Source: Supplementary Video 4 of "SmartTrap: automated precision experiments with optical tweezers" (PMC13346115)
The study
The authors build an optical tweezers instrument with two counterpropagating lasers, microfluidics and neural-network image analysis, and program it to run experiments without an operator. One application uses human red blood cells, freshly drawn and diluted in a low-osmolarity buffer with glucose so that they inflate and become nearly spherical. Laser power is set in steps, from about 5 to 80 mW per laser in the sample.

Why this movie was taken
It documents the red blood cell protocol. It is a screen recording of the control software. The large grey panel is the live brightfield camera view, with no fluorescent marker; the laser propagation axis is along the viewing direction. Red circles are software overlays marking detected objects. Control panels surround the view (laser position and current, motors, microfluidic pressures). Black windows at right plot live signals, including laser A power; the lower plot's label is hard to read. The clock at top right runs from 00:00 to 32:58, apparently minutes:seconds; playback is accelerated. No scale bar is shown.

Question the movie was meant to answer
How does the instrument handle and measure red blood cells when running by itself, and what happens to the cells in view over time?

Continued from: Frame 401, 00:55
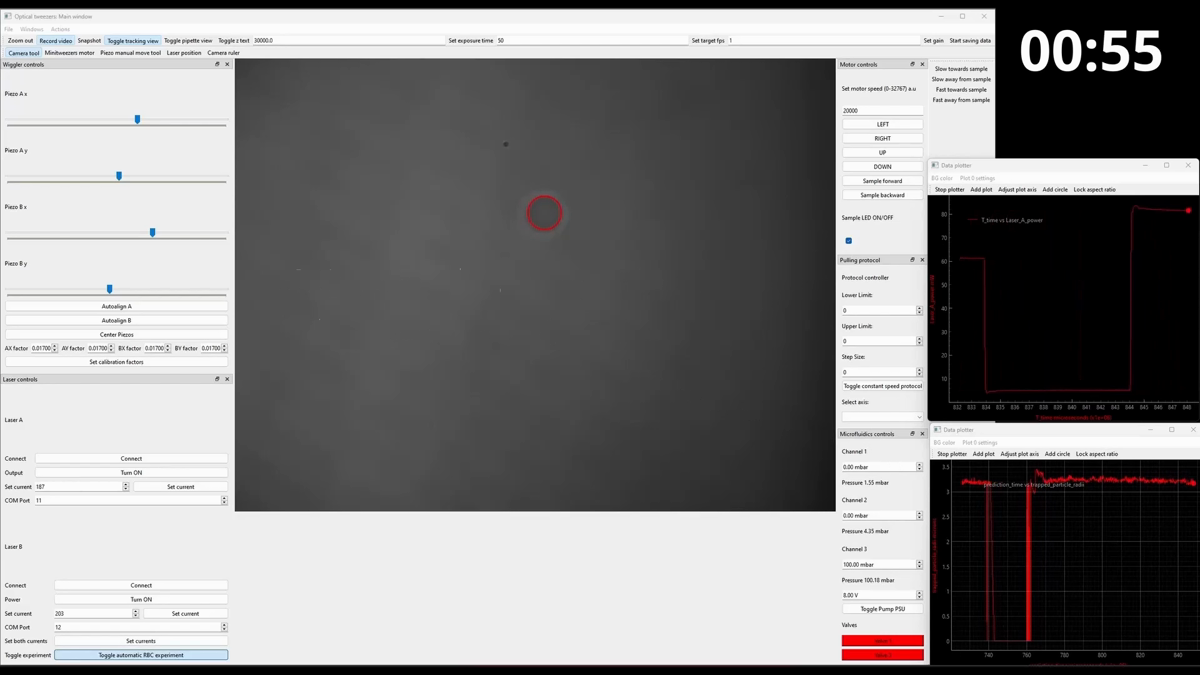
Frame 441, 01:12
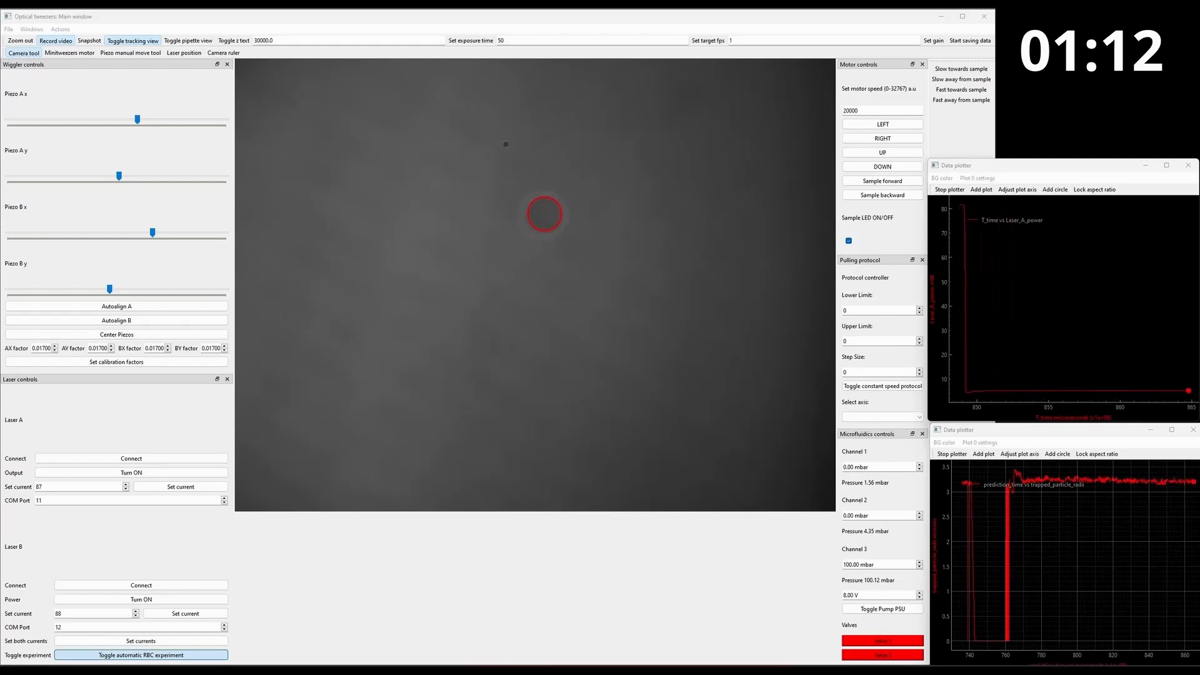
The red blood cell has been released from its strongest pull and survives it: laser A drops from about 82 to 5 mW after a five-second hold, and the cell then rests for about fifteen seconds, still round, grey and trapped. Its radius rises from about 3.18 to 3.20–3.23 µm around unloading and then stays level, back at its value before the pull. The rebound is only about 1%, but it fits a spectrin network that has pulled the cell back without a lasting set; it is too small and noisy to time the recoil.

The radius trace now covers roughly 100 seconds since capture and, after an early settling peak near 3.4 µm, drifts down by only about 1%. Because volume scales with radius cubed in a near-sphere, that would be at most about 3–4% of the volume, so large net water movement is unlikely. This rest already exceeds the usual ten seconds, and the load had reached the stated maximum, so the stretching series for this cell is probably complete.

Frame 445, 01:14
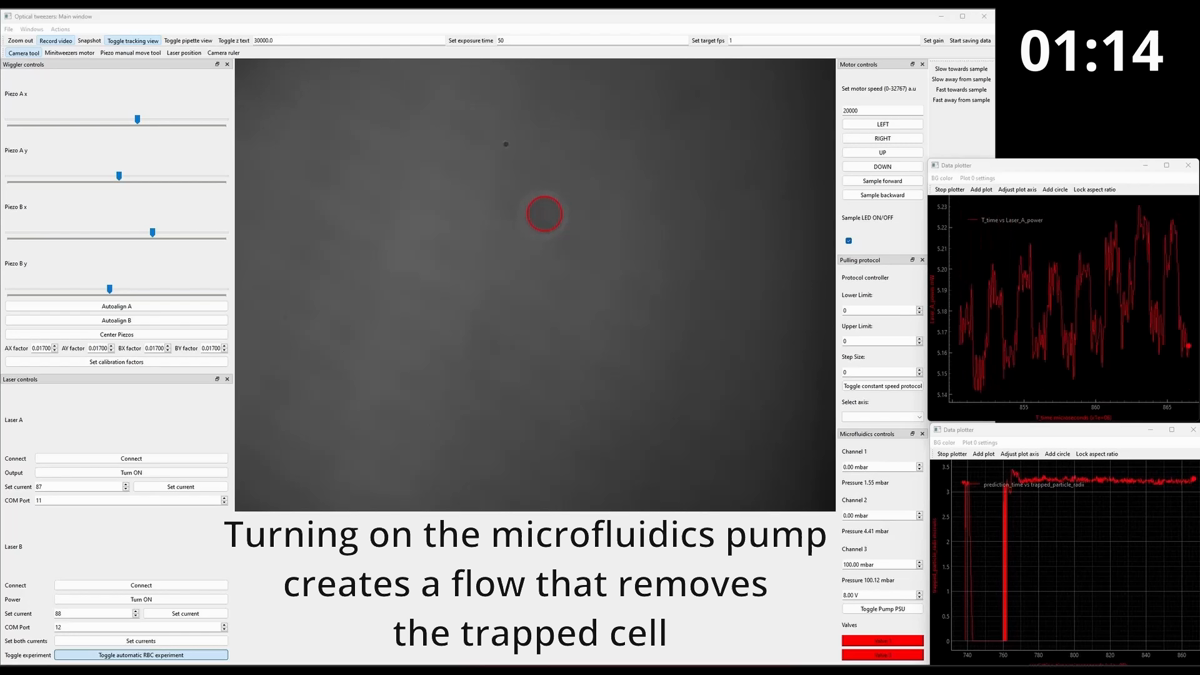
The red blood cell remains trapped and rested, at the end of its stretching series. It stays round and centred, and its radius holds near 3.2–3.25 µm, so the spectrin network shows no delayed change after the strongest pull. The apparent swings in laser A are only a rescaled axis: power varies between about 5.14 and 5.23 mW, under 2%, far too little to deform the cell measurably. A regular alternation within that band is present while the cell is held.

The caption says pump-driven flow will remove this cell, which supports my inference that its series is complete. No displacement is visible yet: the valves are still shut and channel 2 reads only about 4 mbar. At 5 mW per beam, I estimate that the trap resists only a few piconewtons sideways. Viscous drag on a sphere this size is about 0.06 pN per µm/s, so flow of several tens of µm/s would probably free it without substantially straining its membrane.

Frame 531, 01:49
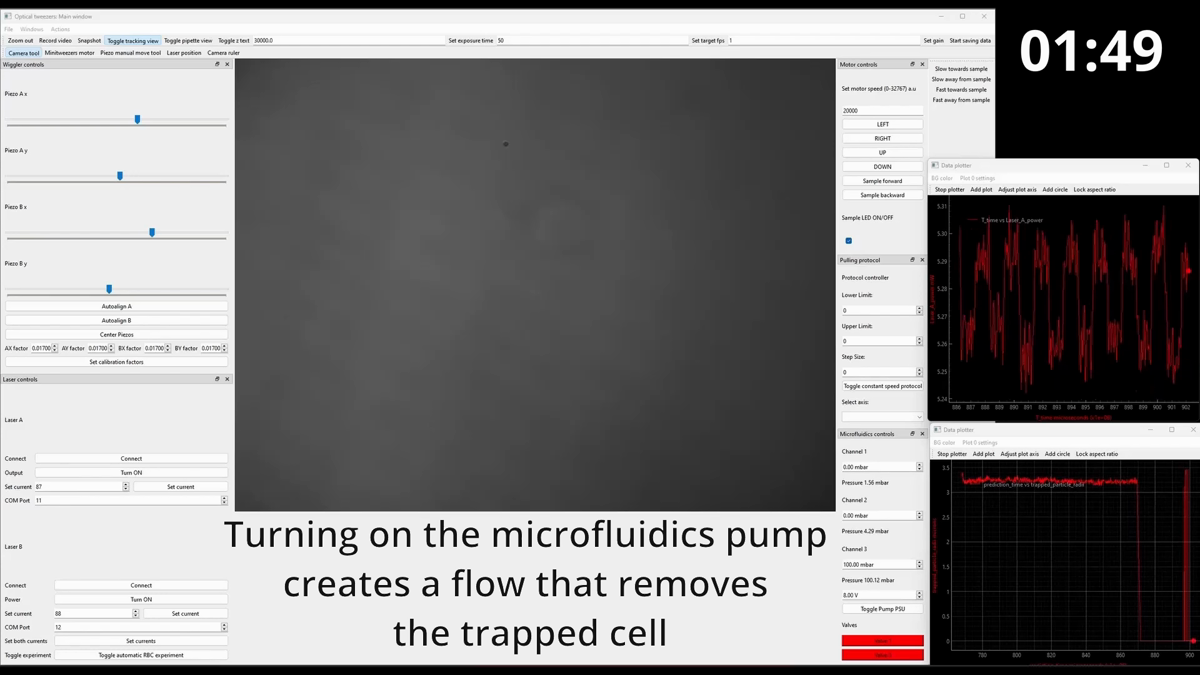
The red blood cell has been swept from the trap by flow, and the trap then stands mostly empty for about half a minute. The cell is still in place at 01:16; by 01:17 the valves are open with channel 2 set to 50 mbar and the cell is gone, and channel 2 reads 48 mbar by 01:19. Its radius trace drops to zero near 870 s. Viscous drag probably exceeded the weak optical force at 5 mW. The exit itself falls between frames, but its timing makes washout likelier than lysis. Laser A rises only about 0.08 mW at the loss, so extra beam force is not the cause; perhaps less light is scattered once the cell leaves.

The valves are shut again by 01:22, then open briefly three more times, near 01:26, 01:34 and 01:40, without the high channel 2 pressure. These pulses probably carry fresh suspension into the chamber. At 01:44 something is detected two to three cell radii from the old trap site, and near 899 s the radius briefly reads about 3.4, plausible for another swollen cell drifting in. The current reading is zero, so stable capture has not happened.

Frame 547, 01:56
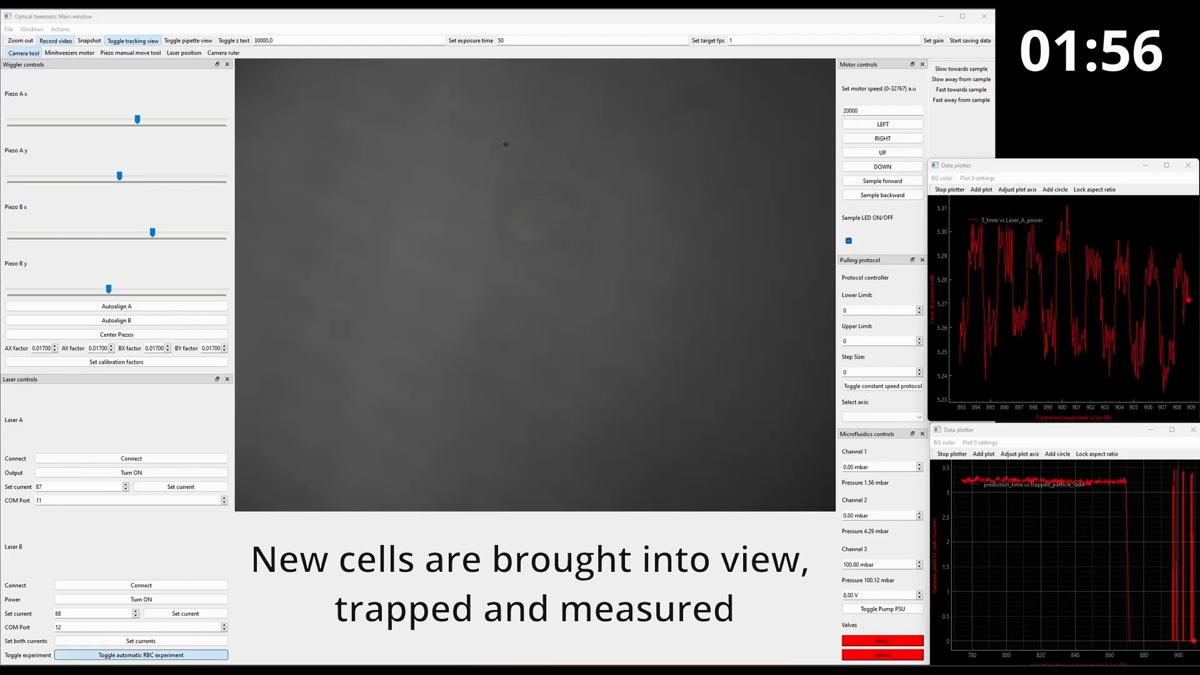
A candidate red blood cell is now near the trapping region, but the movie does not yet show stable capture. From 01:52 to 01:54 the detected cell holds nearly the same position, and by 01:55 it has shifted by roughly two cell radii, or 5–6 µm if its radius is about 3.3 µm. Diffusion would move so large a cell only about 0.5 µm in a second, so stage motion, residual flow or optical attraction is likelier. The valves stay shut and the pressures steady, arguing against a fresh pulse of flow.

The radius trace makes several brief returns to about 3.3–3.4 µm, plausible for another swollen cell, but reads zero now. A faint round outline may remain where the cell was last detected, so these gaps probably reflect weak contrast or defocus rather than repeated loss. Laser A stays near 5.25–5.3 mW, so no stretching has begun, whatever the caption promises.

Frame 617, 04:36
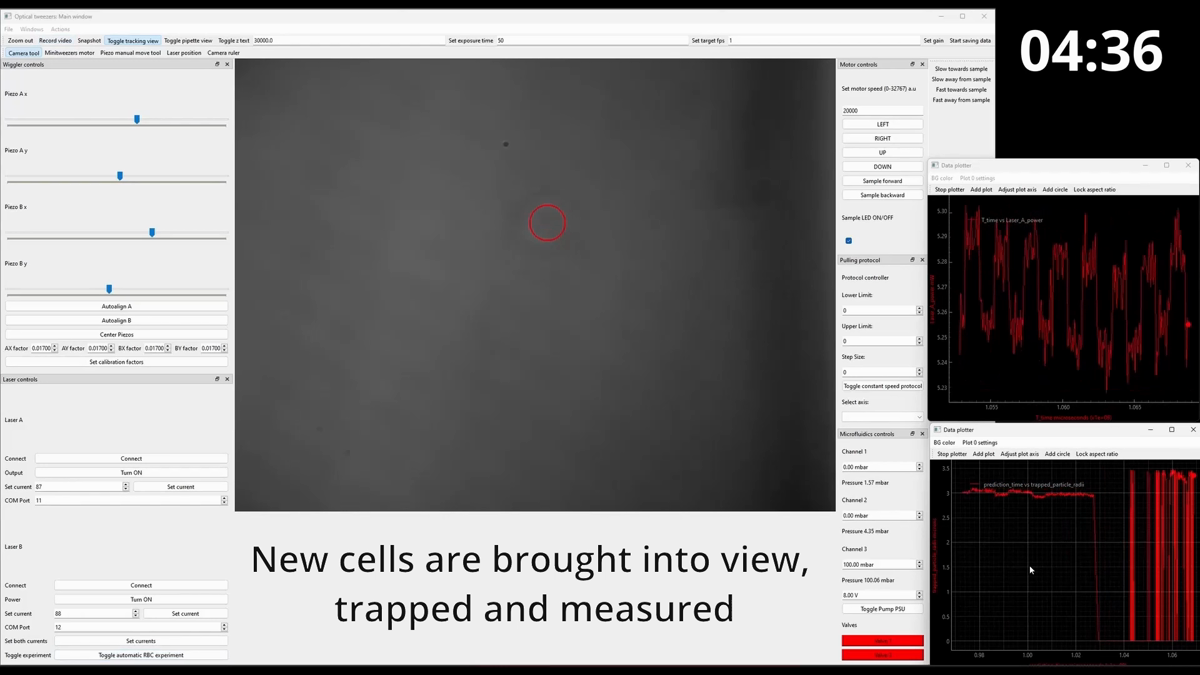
A second red blood cell has been captured, stretched through the whole series and washed out, and a third is being positioned. The blurred candidate vanished at 02:03 as the valves opened; a fresh cell then entered, and by 02:09 it is held as a dark, round body while laser A falls about 0.1 mW. Its radius is near 3.06 µm, about 6% below the first, implying roughly 16% less volume; this probably reflects natural variation or swelling.

Under five seconds at 61 mW, its radius falls from about 3.03 to 2.95 µm, then returns fully at 5 mW. Under 82 mW it falls again, from about 3.01 to 2.91, but recovers only to about 2.96 and stays there for the remaining twenty seconds. These steps of 2.5–3% rise well above the noise, giving the clearest sign yet that the beams elongate the cell and spectrin recoils. The incomplete last recovery could mean skeletal creep, slight water loss or a focus change. At 03:56 the cell is gone with the valves open and laser A jumps up, so flow removed it.

The third cell reads about 3.3–3.4 µm, but it moves about while laser A fluctuates around 5.23–5.30 mW, the empty-trap level, so it is not stably trapped. It looks blurred, and defocus may inflate such readings.

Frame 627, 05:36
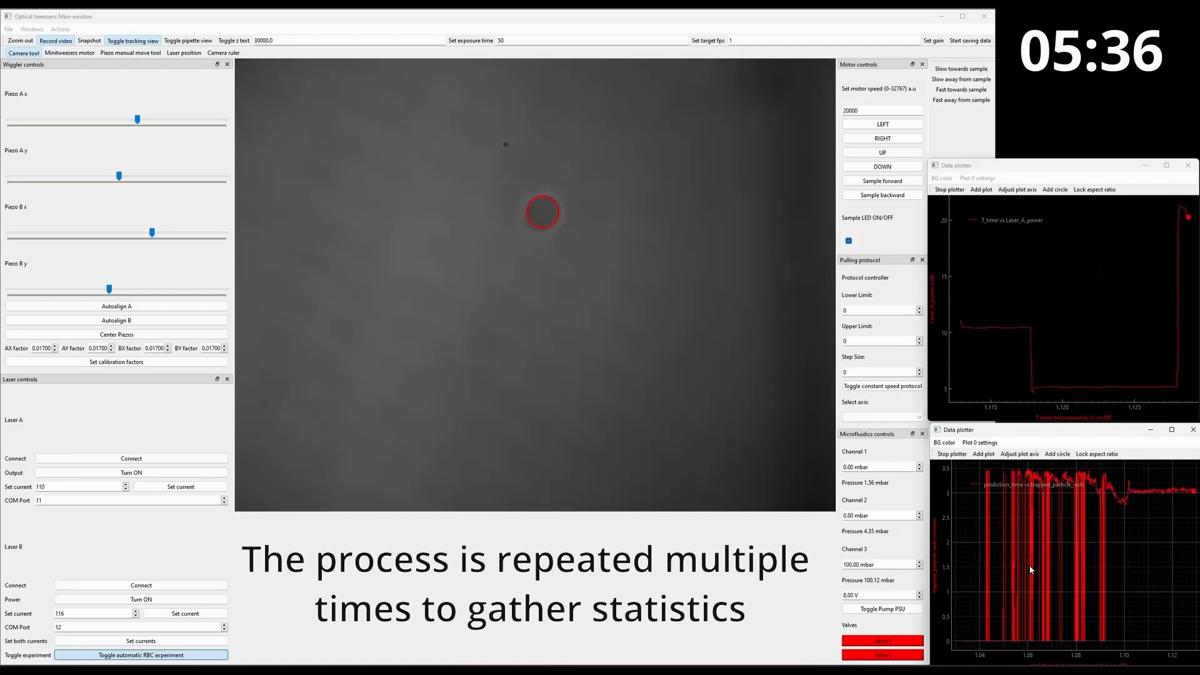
The third red blood cell has been captured and is now being stretched, which settles my doubt about its trapping. Its intermittent readings near 3.2–3.4 µm slide smoothly to about 2.8 µm, then jump near 1,100 s and settle at about 3.05 µm. A real change of that size would swing the volume of a near-sphere by roughly 25–35%, with no pull or buffer pulse seen to cause it. More probably the beams drew the cell through focus to its trapping depth, where its edge now looks sharper. The settled value supports defocus having inflated the earlier readings.

After more than ten seconds held near 5 mW, the cell takes five seconds at 10.5 mW, ten seconds of rest, then a step to about 20 mW roughly one second ago. Its radius shows no clear narrowing, so the spectrin network and membrane tension probably resist these weak pulls, as in the first cell. The same sequence makes the cells' responses comparable.

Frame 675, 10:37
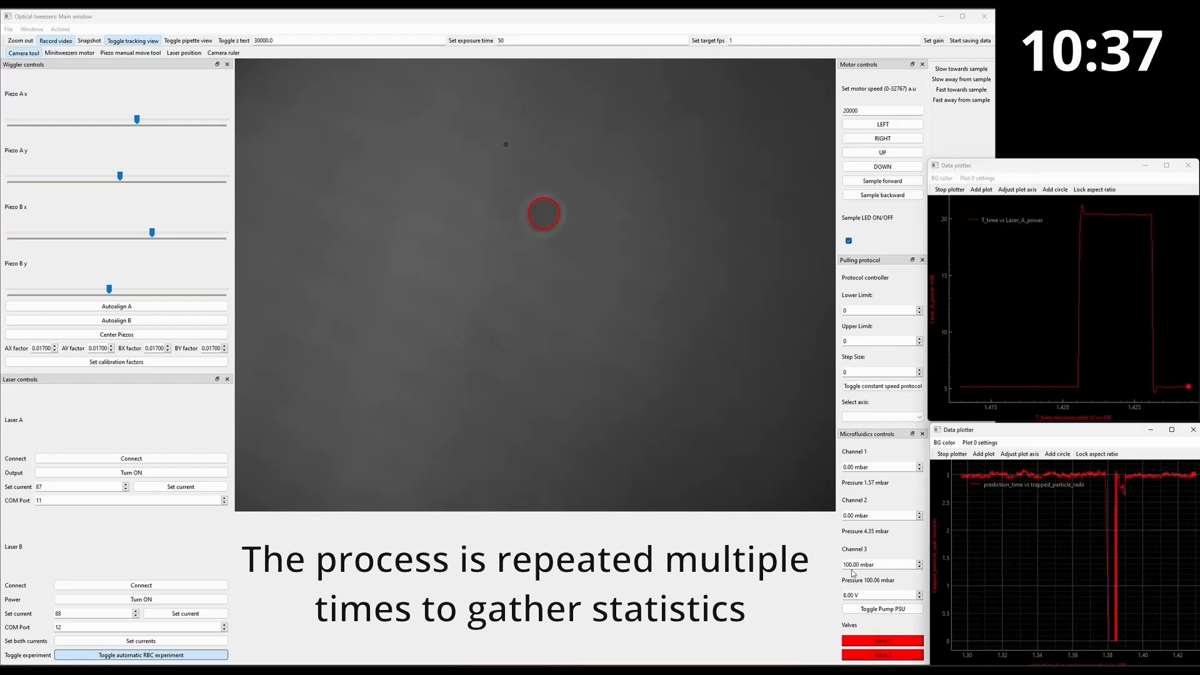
The third red blood cell completes its stretching series, and two more captures follow. Its radius falls from about 3.10 to 3.00 µm at 61 mW and from about 3.08 to 2.97 at 82 mW, being under that top load at 06:26, and returns near 3.09 each time before flow removes it at 06:48. This 3–4% response is larger than the second cell's but fits elastic spectrin recoil without a lasting set.

By 08:07 a fourth cell is settling into the trap. Laser A drops about 0.12 mW as it does so, mirroring the rise when earlier cells left, so the trapped cell itself probably scatters light away from the detector. Its radius dips by about 2% at 41 and 61 mW and still reads about 3.0 µm at 09:47. Laser A then returns to its empty level about twenty seconds after the 82 mW pull ends, the same delay as before the earlier washouts, so the cell was probably flushed on schedule. Another cell is held within about ten seconds; its similar 3.0 µm radius means recapture cannot be excluded. It has just rested two seconds after a 20 mW pull, without clear narrowing.

The third, fourth and fifth captures pass through dips near 2.6–2.8 µm, and the fourth changes from bright-centred to uniformly dark as it settles, supporting movement through focus over volume change.

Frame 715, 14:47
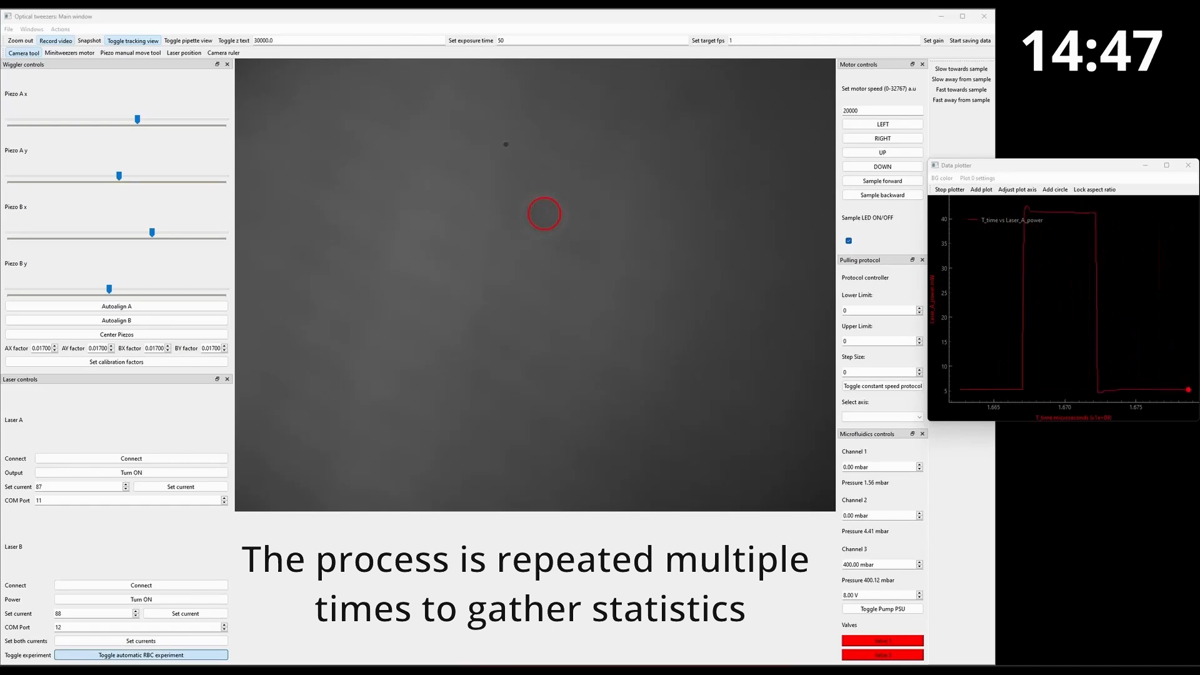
The fifth red blood cell completes its pull-and-rest series and yields more than the others. Its outline shrinks from about 2.97 to 2.84 µm under 61 mW at 11:02, stays there at 82 mW at 11:17, and has not widened again several seconds after unloading at 11:27. This 4–5% lasting narrowing could be skeletal creep, water loss or a focus shift. By 11:42 the valves are open and the cell is gone.

The next pulls act on an empty trap. At 12:07 four objects are marked, one at the trap site, but no cell body is visible there and laser A stays at its empty level; pulls at 10.5 and 20.5 mW follow before the detection disappears at 12:42. The detector probably mistook background for a cell, so nothing was stretched, lost or ruptured.

A real cell appears in the trap at 13:47 and has since taken 10.5, 20.5 and 41 mW pulls. It is round, about 3.05 µm in radius, but only about half as dark as the earlier cells, and laser A dips only about 0.03 mW on its arrival. Low haemoglobin would weaken both signals, but defocus or poor centring could too.

The radius plot is gone from 10:52, when channel 3 has also been raised from 100 to 400 mbar after a cursor appeared at that field, so a person probably intervened.

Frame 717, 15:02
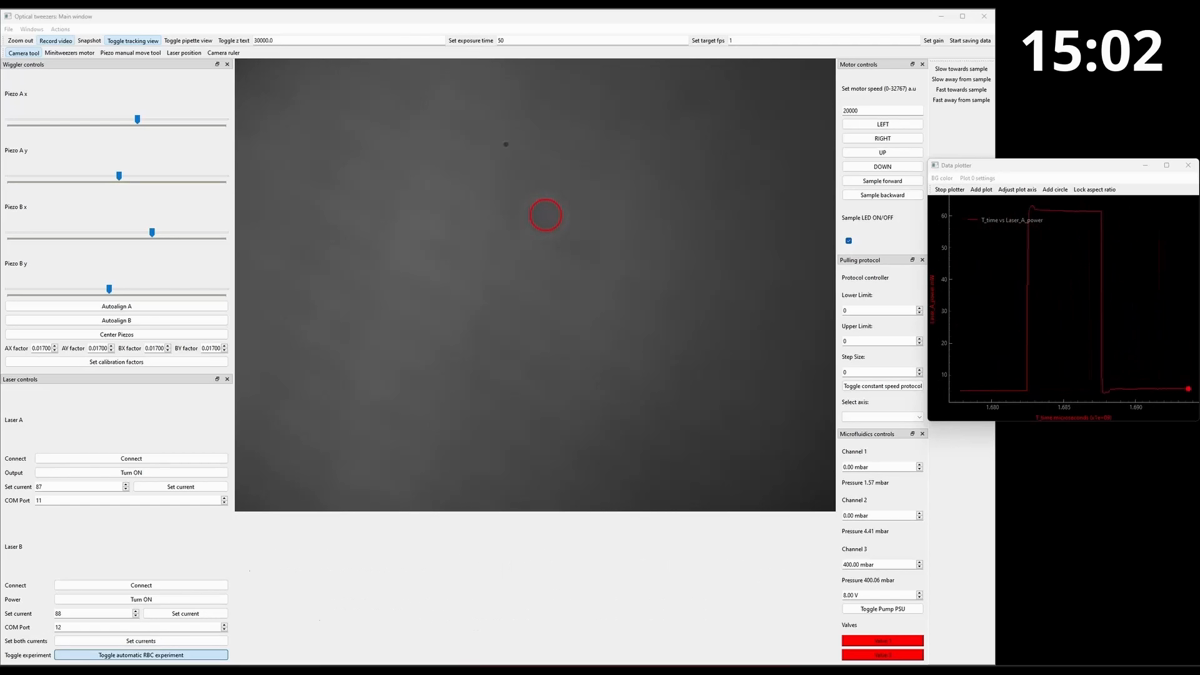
The trapped red blood cell has come through a stronger pull and is resting again. After about ten seconds of recovery from 41 mW, it took roughly 61 mW for five seconds, and laser A has now been back near 5 mW for about six. The cell itself was not seen under load, but it is still detected at the trap site with an outline of about the same size. This gives no sign of escape or gross lasting deformation, as expected if the spectrin network recoiled elastically. A 2–3% set would be hard to tell from the frame-to-frame scatter of the detection circle.

The cell is as pale as before and has not faded further, so progressive haemoglobin leakage is unlikely. Its steady paleness could reflect a position out of focus, or a cell that already held less haemoglobin when it was caught; the movie does not decide between them. If the sequence holds, the 82 mW pull should follow in about four seconds.

